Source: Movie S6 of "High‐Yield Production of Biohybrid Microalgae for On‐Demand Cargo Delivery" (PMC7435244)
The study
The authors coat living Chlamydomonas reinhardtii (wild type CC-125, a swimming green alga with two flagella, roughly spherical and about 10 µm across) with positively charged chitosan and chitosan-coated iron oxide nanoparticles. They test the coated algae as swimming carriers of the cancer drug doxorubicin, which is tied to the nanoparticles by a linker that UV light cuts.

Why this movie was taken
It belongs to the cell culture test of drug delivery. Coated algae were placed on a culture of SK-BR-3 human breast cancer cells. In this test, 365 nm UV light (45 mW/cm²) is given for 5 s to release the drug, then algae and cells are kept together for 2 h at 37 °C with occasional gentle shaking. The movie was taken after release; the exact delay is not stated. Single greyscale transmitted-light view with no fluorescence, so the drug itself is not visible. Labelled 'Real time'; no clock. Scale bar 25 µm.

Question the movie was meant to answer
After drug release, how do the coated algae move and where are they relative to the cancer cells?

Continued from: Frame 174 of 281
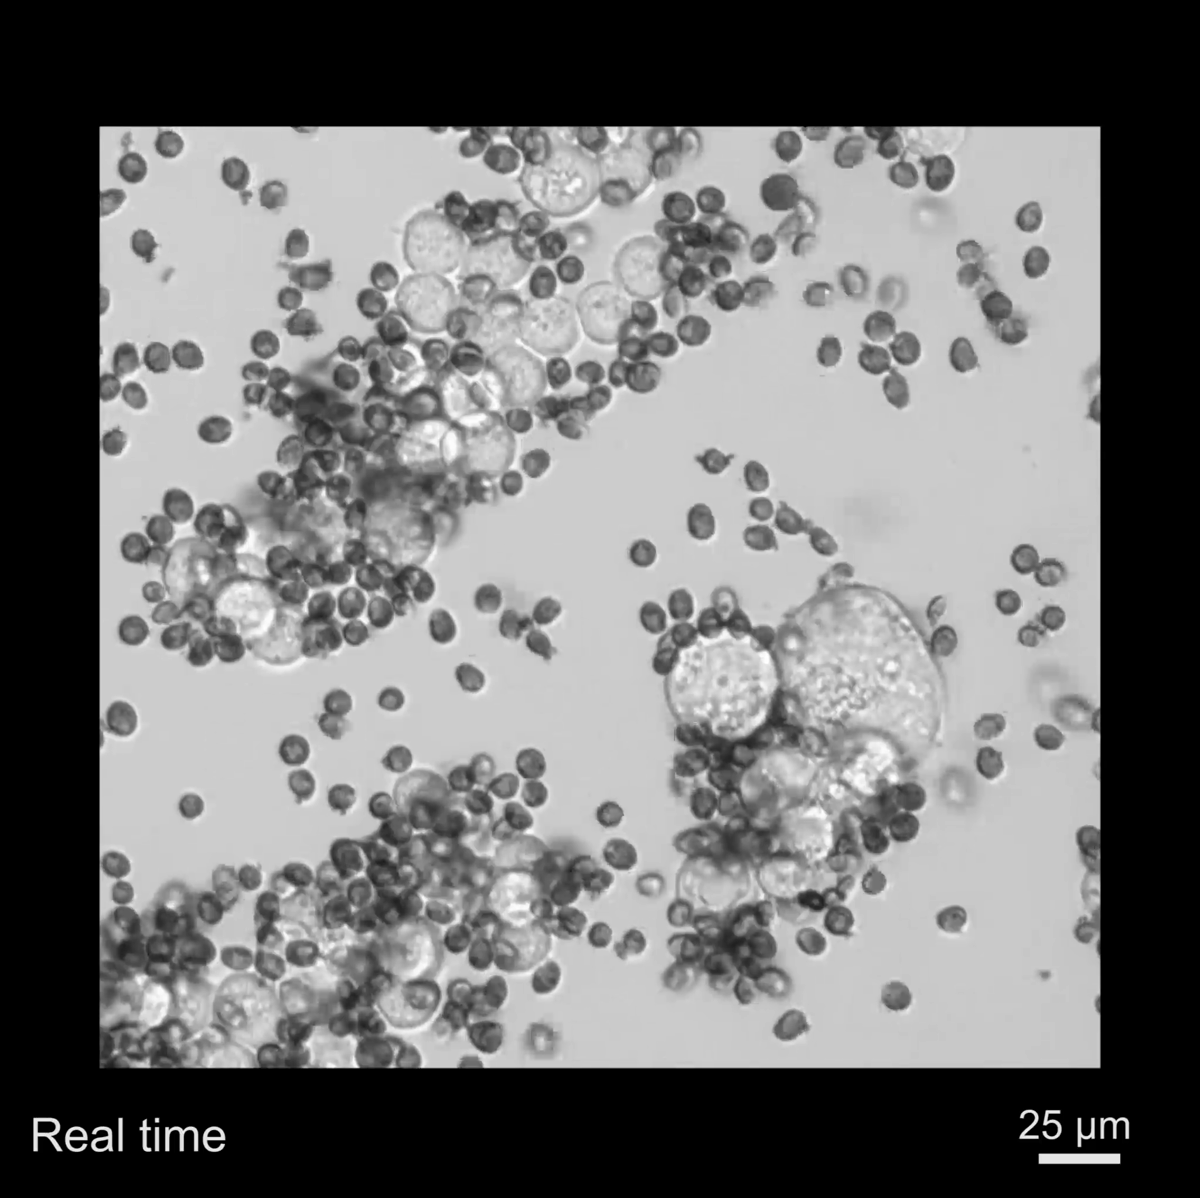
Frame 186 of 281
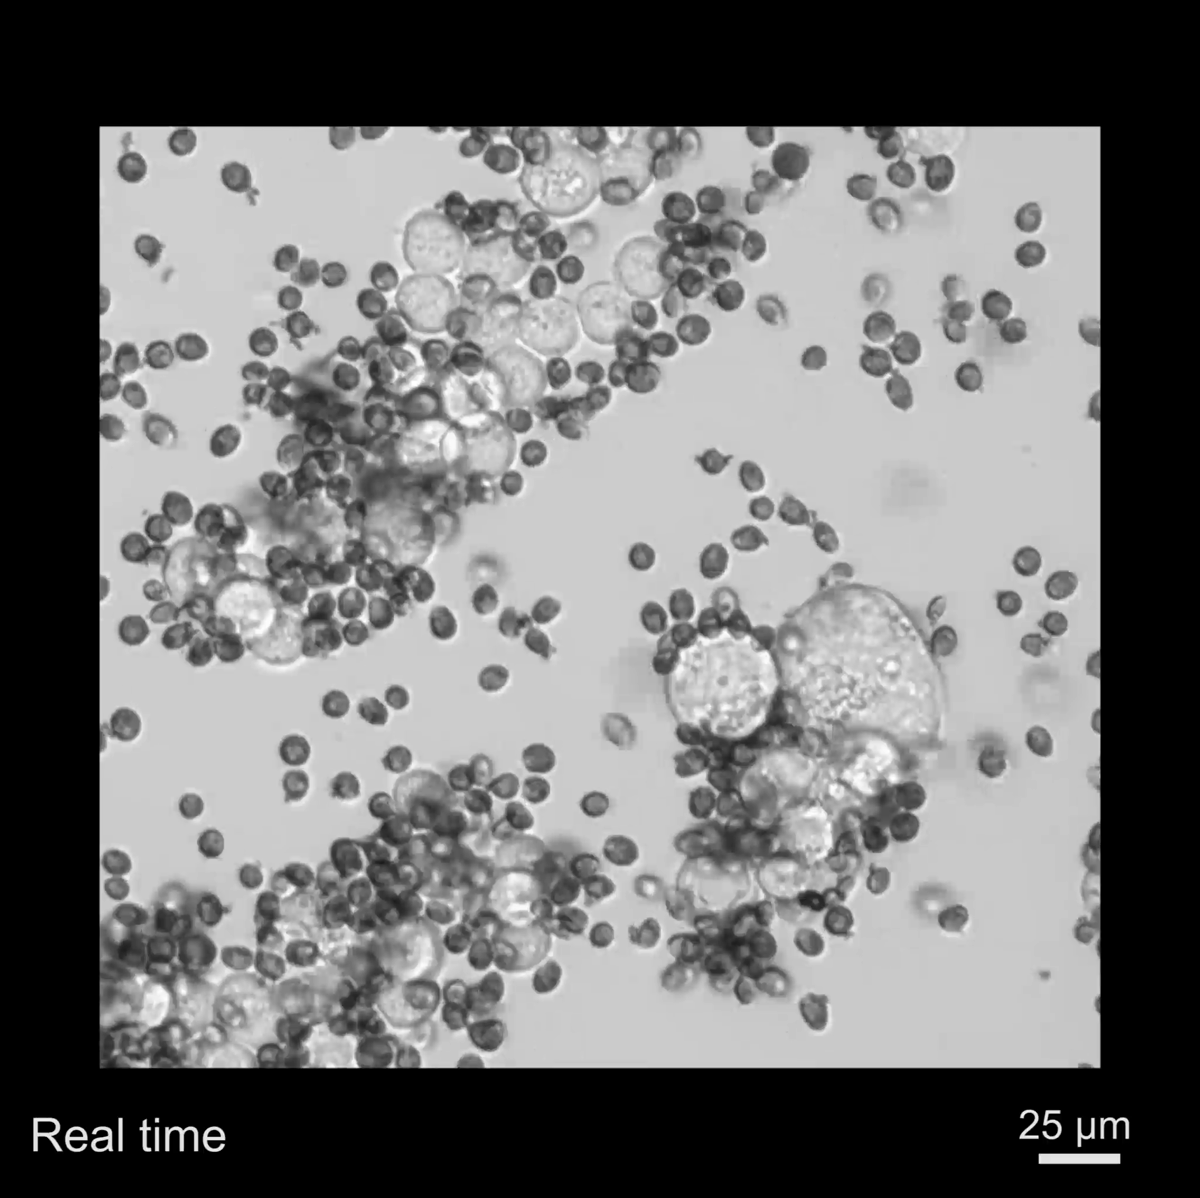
Coated algae steer sharply and independently, and some swim as linked groups. Beyond the giant cell, one comes into focus while heading toward it, makes a U-turn about 30 µm short of its margin and swims back out, so turning does not require touching a cancer cell. Near the compact group of four, the alga that had stopped there swims off again, about 21 µm net toward the upper cluster, while another bends around and ends almost where it had been. Brief loss of flagellar synchrony or an uneven coat could produce such turns.

Farther out, three apparently joined algae rotate nearly half a turn, roughly 130-150°, while staying together. This suggests a mechanical link, either chitosan bridging or incomplete daughter separation, with at least one member probably still beating its flagella.

One alga travels about 13 µm toward the round cell, then stalls outside its rim row; another, blurred, probably leaves the clump beneath it. The inner rim, compact four and cancer cells look unchanged.

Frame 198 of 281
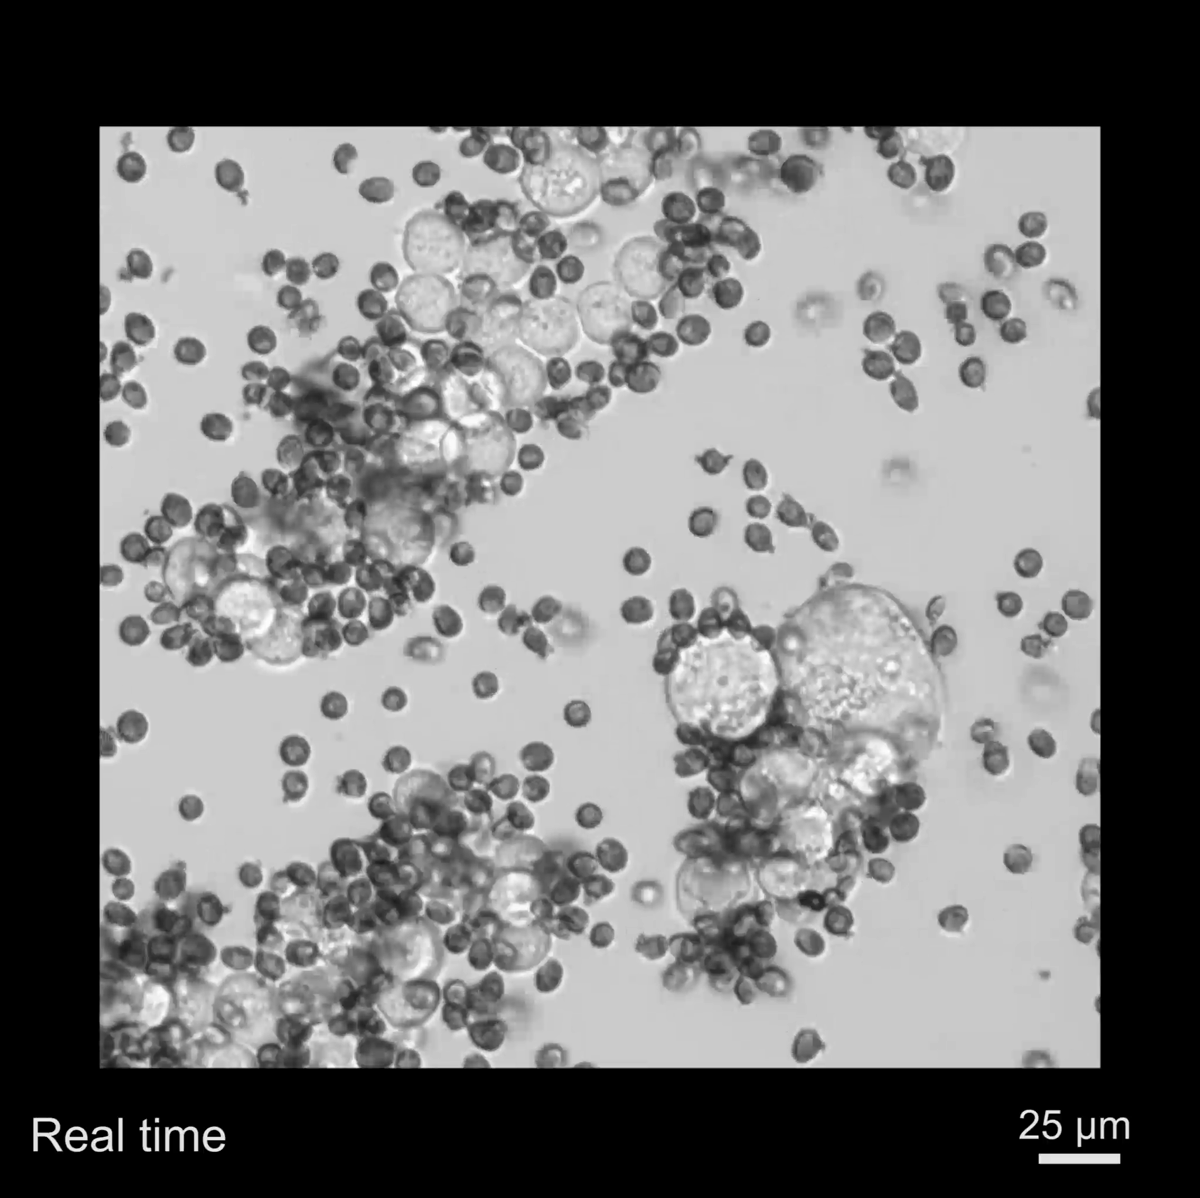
Coated algae still sustain fast swimming. One swims from near the compact group of four to a free pair, about 37 µm at a fairly steady pace; at the playback rate guessed earlier, this is roughly 77-92 µm/s, close to uncoated cells and a little above the earlier estimate. Another covers about 28 µm beyond the giant-cell cluster, heading away from it while coming into focus.

Encounters again end without capture. The alga that had stalled outside the round cancer cell's rim row moves off, overlaps a member of the loose free group, then veers away, so it was not held at either place. Flagellar contact could deflect it, but overlap at different heights remains possible. Late on, a long-standing member of the outer layer beside the rim row also slips about 6 µm outward, so even a lasting place near the cancer cell can be given up. Near the upper cluster, another alga curves back around a slower neighbour while blurring, probably a turn that also changes depth.

The inner rim and compact four hold, and the cancer cells look unchanged, so firmer holding seems confined to these inner positions.

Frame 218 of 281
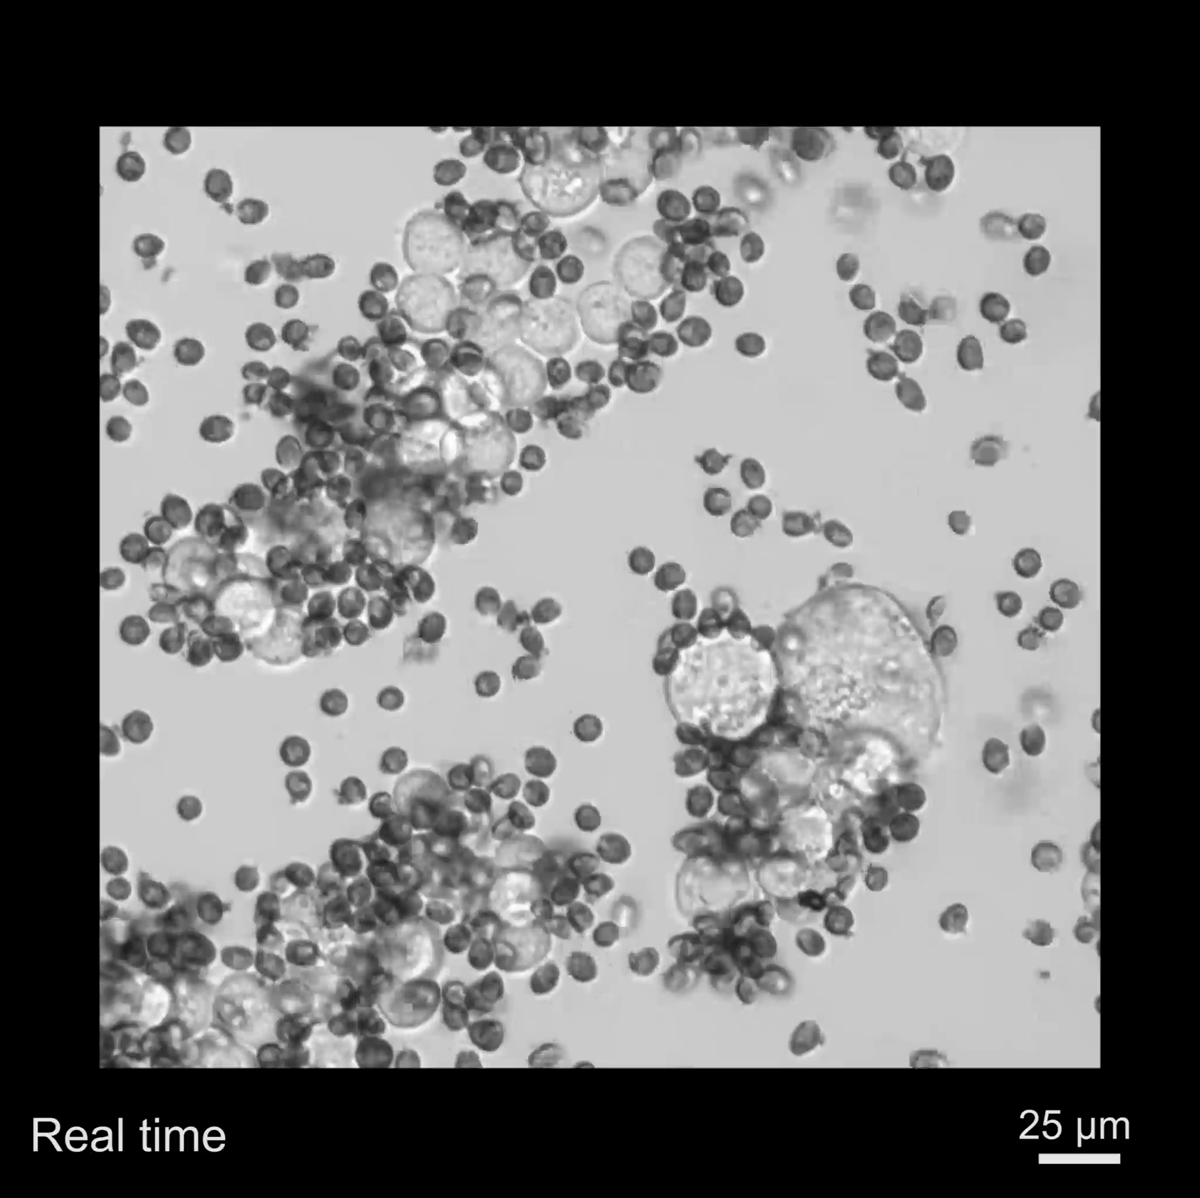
Coated algae keep swimming fast at different depths. One blurred alga swims between members of a free pair and on into open medium, about 57 µm if it is the same cell throughout, or roughly 70-85 µm/s at the guessed playback rate. Above the giant cell, another first sharpens with little sideways travel, then swims about 21 µm across, so it turns from mostly vertical to lateral swimming.

Algae also gather without cancer cells. A blurred swimmer comes up to an alga that has long lingered out of focus beside the compact group of four; both then come into focus and slow there. The linked trio approaches the four by about 9 µm, turning and bending from a line into a triangle and back. Its cohesion strengthens the case for a physical link, by chitosan or incomplete separation, and the bending suggests that the link is flexible.

The alga that slipped from the round cell's outer layer creeps about 14 µm farther, mostly late, and stops between a free neighbour and the remaining outer-layer alga, without touching the cancer cell. The inner rim and cancer cells look unchanged.

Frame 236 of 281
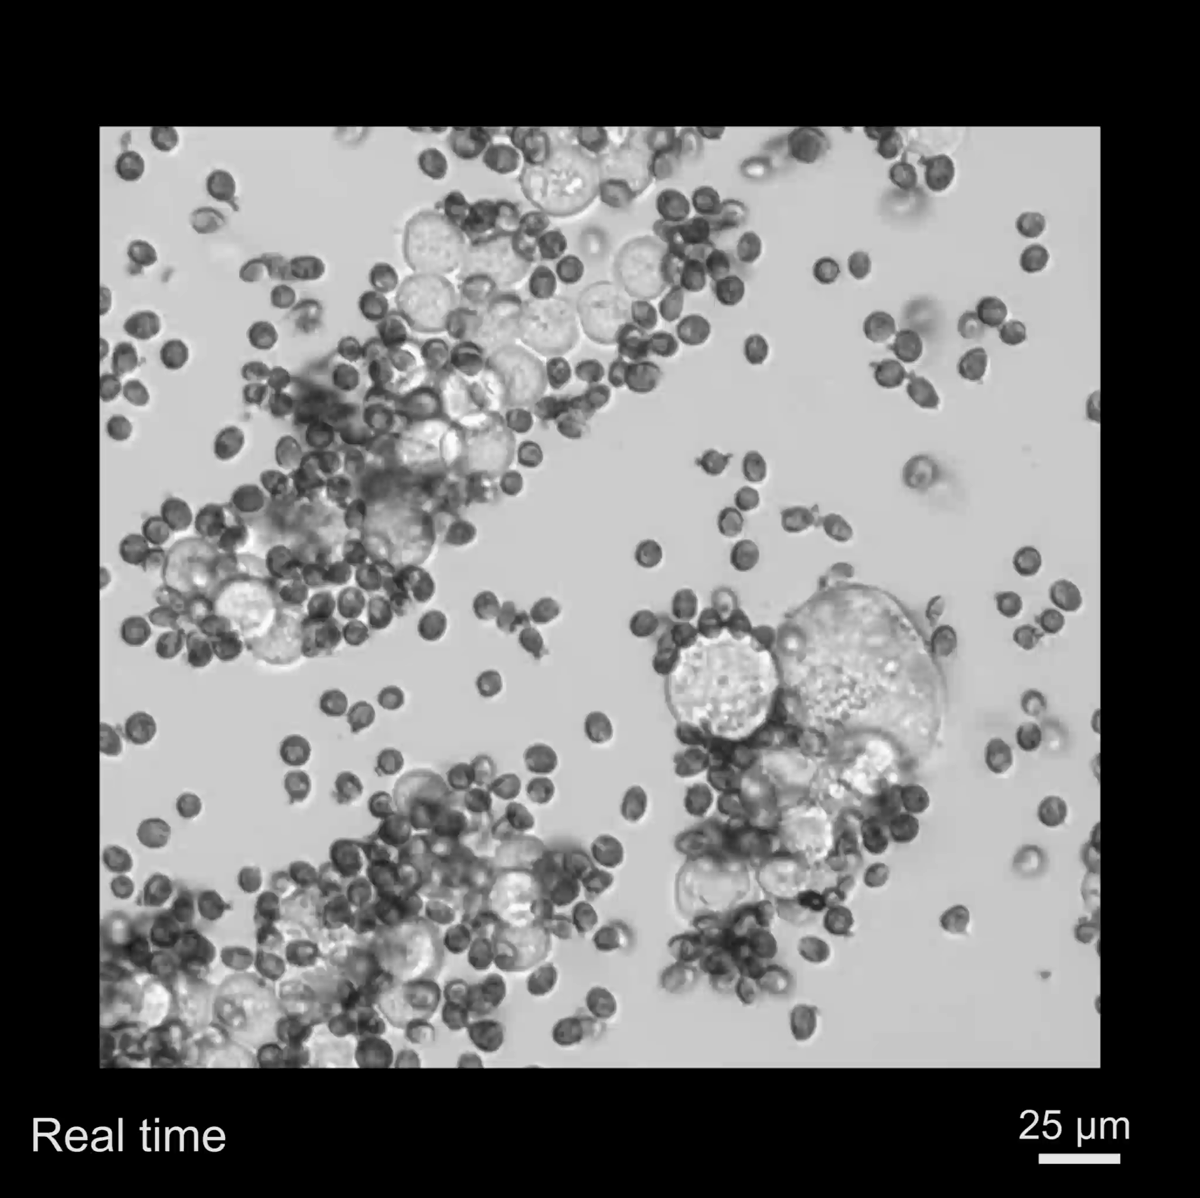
Swimmers from open medium supply the round cancer cell with visitors, passing other algae on the way. One that has slowed beside a small free group rounds its end and speeds up, running about 39 µm toward the round cell, partly out of focus, and leaves the group in place. It meets the outer layer just as the alga that had crept there slides over a neighbour. At the end only the newcomer is sharp, beside the rim row, while the other is a blur, so the earlier stop was not firm binding.

Below the giant cell, an alga swims about 19 µm toward a motionless one, turns beside it without joining, and heads about 20 µm back out. Flagellar contact or close-range flow between the two could trigger this turn, but algae also turn spontaneously.

The gathering beside the compact four disperses. One alga skirts the linked trio and swims about 35 µm to a free pair; the other stays within about 4 µm, joined by a new swimmer that comes into focus. The trio itself goes out of focus next to the four, so a linked group can change depth together. The four stay together, though their outer pair shifts about 3 µm, suggesting a flexible link rather than a rigid coat bridge. The inner rim and cancer cells look unchanged.

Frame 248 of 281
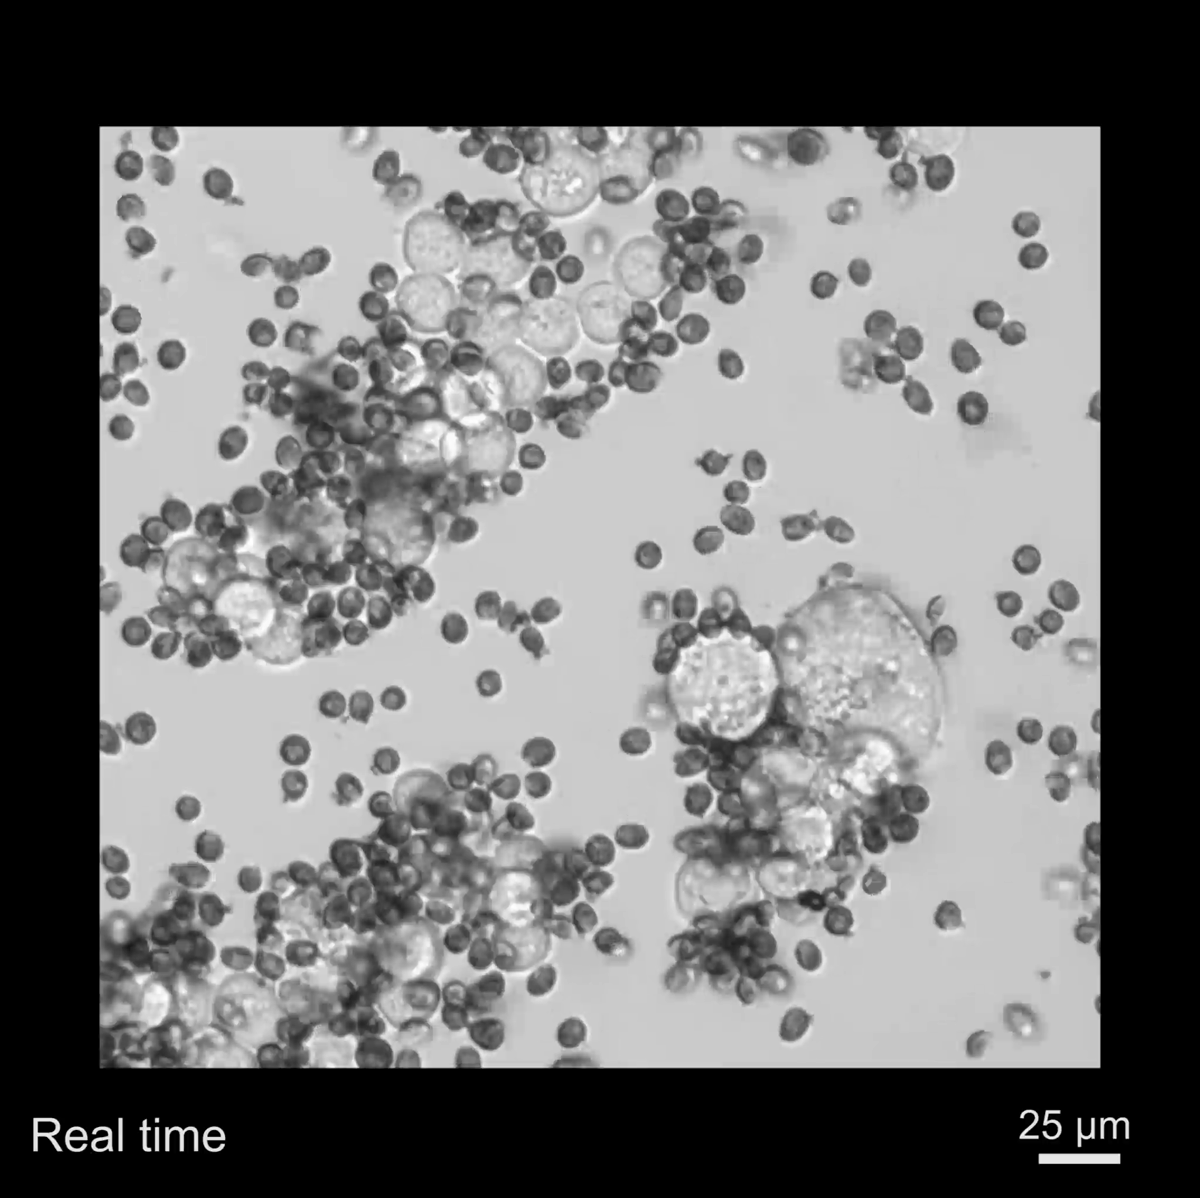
The outer layer around the round cancer cell keeps shuffling, while the inner rim holds. The alga beside the rim row moves about 11 µm outward, then turns back by about 6 µm as it blurs, so it was never fixed. The alga that had slid over its neighbour stays out of focus and slips past the rim row to the cell's free flank, about 27 µm, so it travels at a different height from the algae held there.

The linked trio, also out of focus, crosses the compact group of four, about 23 µm in all, without shifting it, so the two groups lie at different depths. Its members stay together throughout, which again points to a mechanical link. Nearby, another alga covers about 25 µm while coming into focus and meets an oncoming one. They end with their outlines superimposed, too late to tell contact from a crossing.

In the short free chain above the round cell, two algae slide past each other by about 8-11 µm, mostly early, then rest in contact. Flagellar pushing on a loose link could do this, though simple crowding could too. The cancer cells look unchanged.

